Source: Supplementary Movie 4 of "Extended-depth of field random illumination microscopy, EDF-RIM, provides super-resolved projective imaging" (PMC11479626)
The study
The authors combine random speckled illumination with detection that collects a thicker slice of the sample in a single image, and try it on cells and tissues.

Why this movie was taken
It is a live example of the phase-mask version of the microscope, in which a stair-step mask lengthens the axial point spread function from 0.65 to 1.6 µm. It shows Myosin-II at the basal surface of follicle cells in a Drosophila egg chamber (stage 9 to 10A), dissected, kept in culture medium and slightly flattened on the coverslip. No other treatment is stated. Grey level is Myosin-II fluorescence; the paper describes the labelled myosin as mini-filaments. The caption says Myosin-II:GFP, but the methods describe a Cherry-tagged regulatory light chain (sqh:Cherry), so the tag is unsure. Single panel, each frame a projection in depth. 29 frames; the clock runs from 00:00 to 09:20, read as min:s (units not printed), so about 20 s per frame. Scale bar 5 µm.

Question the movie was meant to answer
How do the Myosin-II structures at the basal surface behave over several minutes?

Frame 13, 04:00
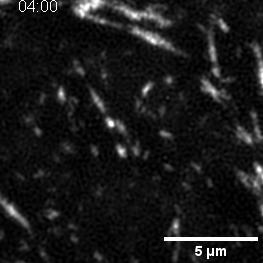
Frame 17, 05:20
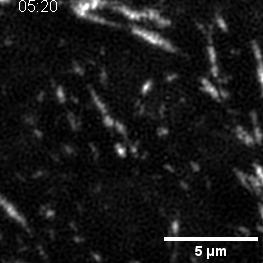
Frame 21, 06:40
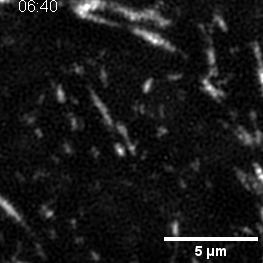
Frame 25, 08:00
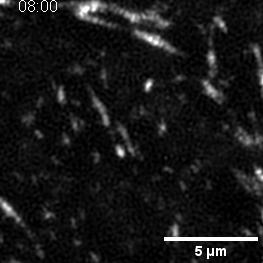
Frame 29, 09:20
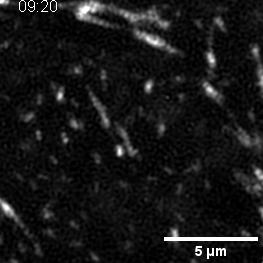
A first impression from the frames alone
One myosin assembly divides and its two halves join opposite neighbours. Seen: at 03:00 to 04:00 a notch opens inside the central assembly, between its dense head and dimmer tail. The head then broadens and merges with the rod above (05:20 to 06:20), while the tail merges with the strand below and reaches the outer punctum. The notch appears to become the lasting offset gap seen to 09:20. The notes describe the spot spreading and the gap separately, but not that a boundary formed inside a single unit and moved the segment border. Inference: mini-filament stacks may split and change partners along nearby actin cables, shifting the contractile unit boundary without moving the cables. Alternatively, the assembly was always two overlapping units that were resolved only later.

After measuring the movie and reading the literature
One bright myosin cluster parts from its tail
In one cell, a bright myosin cluster comes apart from its dimmer tail over a few minutes, and the bright part joins the rod above while the tail links to the strand below; whether one cluster split or two touching clusters separated could not be settled.

What cannot be decided comes first. Whether one stack split, or two touching stacks parted, is open. A two-component fit favours two from frame 1, but the same fit also favours two for an isolated punctum and another rod, so it is not proof. Actin was not labelled. The event was shown in 1 of 3 assemblies of one row, in one cell; the test on the two neighbours failed, and Movie 3 is too dense for a repeat.

What is seen is clear. The central assembly has a dense head, facing a rod above, and a dimmer tail, facing a thin strand below. The head moves about 0.5 µm towards the rod in 5.7 min, while the tail moves less. The head-tail link weakens from about 150 grey levels to 23, the rod-head link rises from about 20 to about 90-100, and the tail-strand link rises late from about 30 to 77. The first two cross at 05:40-06:00. The notch followed from frame 9 lies on one continuous path to the lasting gap, so the first reader's observation holds.

Two corrections apply. At 03:00-04:00 the notch is no deeper than beading in the peripheral bundle; it stands out from about 04:40, and not in every frame. And the head does not simply pass into the rod: from frame 13 to 29 the signal above the notch falls by 39-51% after bleach correction, under all backgrounds tried, while that below stays level. Upper material is lost or leaves the imaged depth.

The most likely reading, about 50%, is two abutting stacks drawn apart by sliding, the upper one partly dissolving. For it are a weak second maximum in frames 1-2, a steady tail share, and the fit of frame-13 shapes to frames 8-12. Against it, that maximum is within beading, no dip exists in frames 4-6, and those shapes fit frames 1-7 less well. True division keeps about 30%. A shift of a contractile-unit border is untested.

The paper reports only mini-filament rotation; Fig. S5 and the movie pages show no such event. Movie 4 matches neither S5D's interval nor Movie 3's texture, so its label is uncertain. Nearest known is NM-IIA sliding, clumping and fusing on stress fibres; splitting and stacking are also stated in print, and stack segregation in muscle. What remains new is one followed exchange of neighbours.

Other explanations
1. True division of one cohesive stack (about 30%). For: no dip at f4-6, then progressive opening; poorer match of the frame-13 shapes to f1-7. Against: weak second maximum at f1-2 and steady tail share, neither specific.
2. Turnover rather than movement as the main cause (about 15%). For: 39-51% bleach-corrected loss above the notch from f13 to f29, and the box around the upper rod gains nothing (16.0 to 9.5, uncorrected). Against: the head peak moves steadily before it dims.
3. Reconstruction, focus or drift artefact (about 5%). Against: no dark ring beside a bright punctum (left side), gap remains after the head dims, and the punctum in the row does not fade. The early notch alone would not exclude RIM granularity.
Different depths within the 1.6 µm axial PSF cannot be excluded and would be a form of the best explanation.

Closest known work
Nearest: PMC9561149 (opened, passages). In wild-type cells NM-IIA filaments fuse into thicker stacks; in Caldesmon knockout cells they slide abnormally along arcs and are pulled unequally in opposite directions, leaving clumps and empty stretches. Same: sliding, gap opening and fusion. Differs: mammalian cells, knockout; the opened passages follow no single assembly exchanging neighbours.
PMC7365473 (opened, passages): states that live super-resolution imaging revealed splitting, expansion, concatenation, long-range attraction and stacking, citing Fenix 2016 and Hu 2017 among others (originals not opened). Same class of events; a modelling paper.
PMC12239948 (opened, passages): Drosophila flight-muscle sarcomeres divide by segregating myosin stacks. Differs: muscle, new Z-disc, protein refilled.
PMC13031461 (opened, passages): review of expansion and concatenation.
PMC7877910 (opened, passages): cortical stress fibres from myosin pulses; different process.
PMC4759631, PMC5865161, PMC5399299, PMC7263567: follicle-cell basal myosin, search abstracts only.
Left as new: one followed example of an exchange of partners along a row.

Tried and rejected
Two-Gaussian fit as proof of two units: not specific, since a punctum and another rod also prefer two; probability lowered from 65% to 50%. Automatic link test on the left and right rods: anchors on box edges, uninformative; earlier head tracking there jumped between features. Rigid registration: whole-frame shifts up to 3.4 px disagreed with peripheral bundles, so not applied. Depth of the early notch as evidence: within beading. Intact transfer of the head into the rod: rejected by signal loss under every background and bleaching choice. Repeat in Movie 3: too dense.

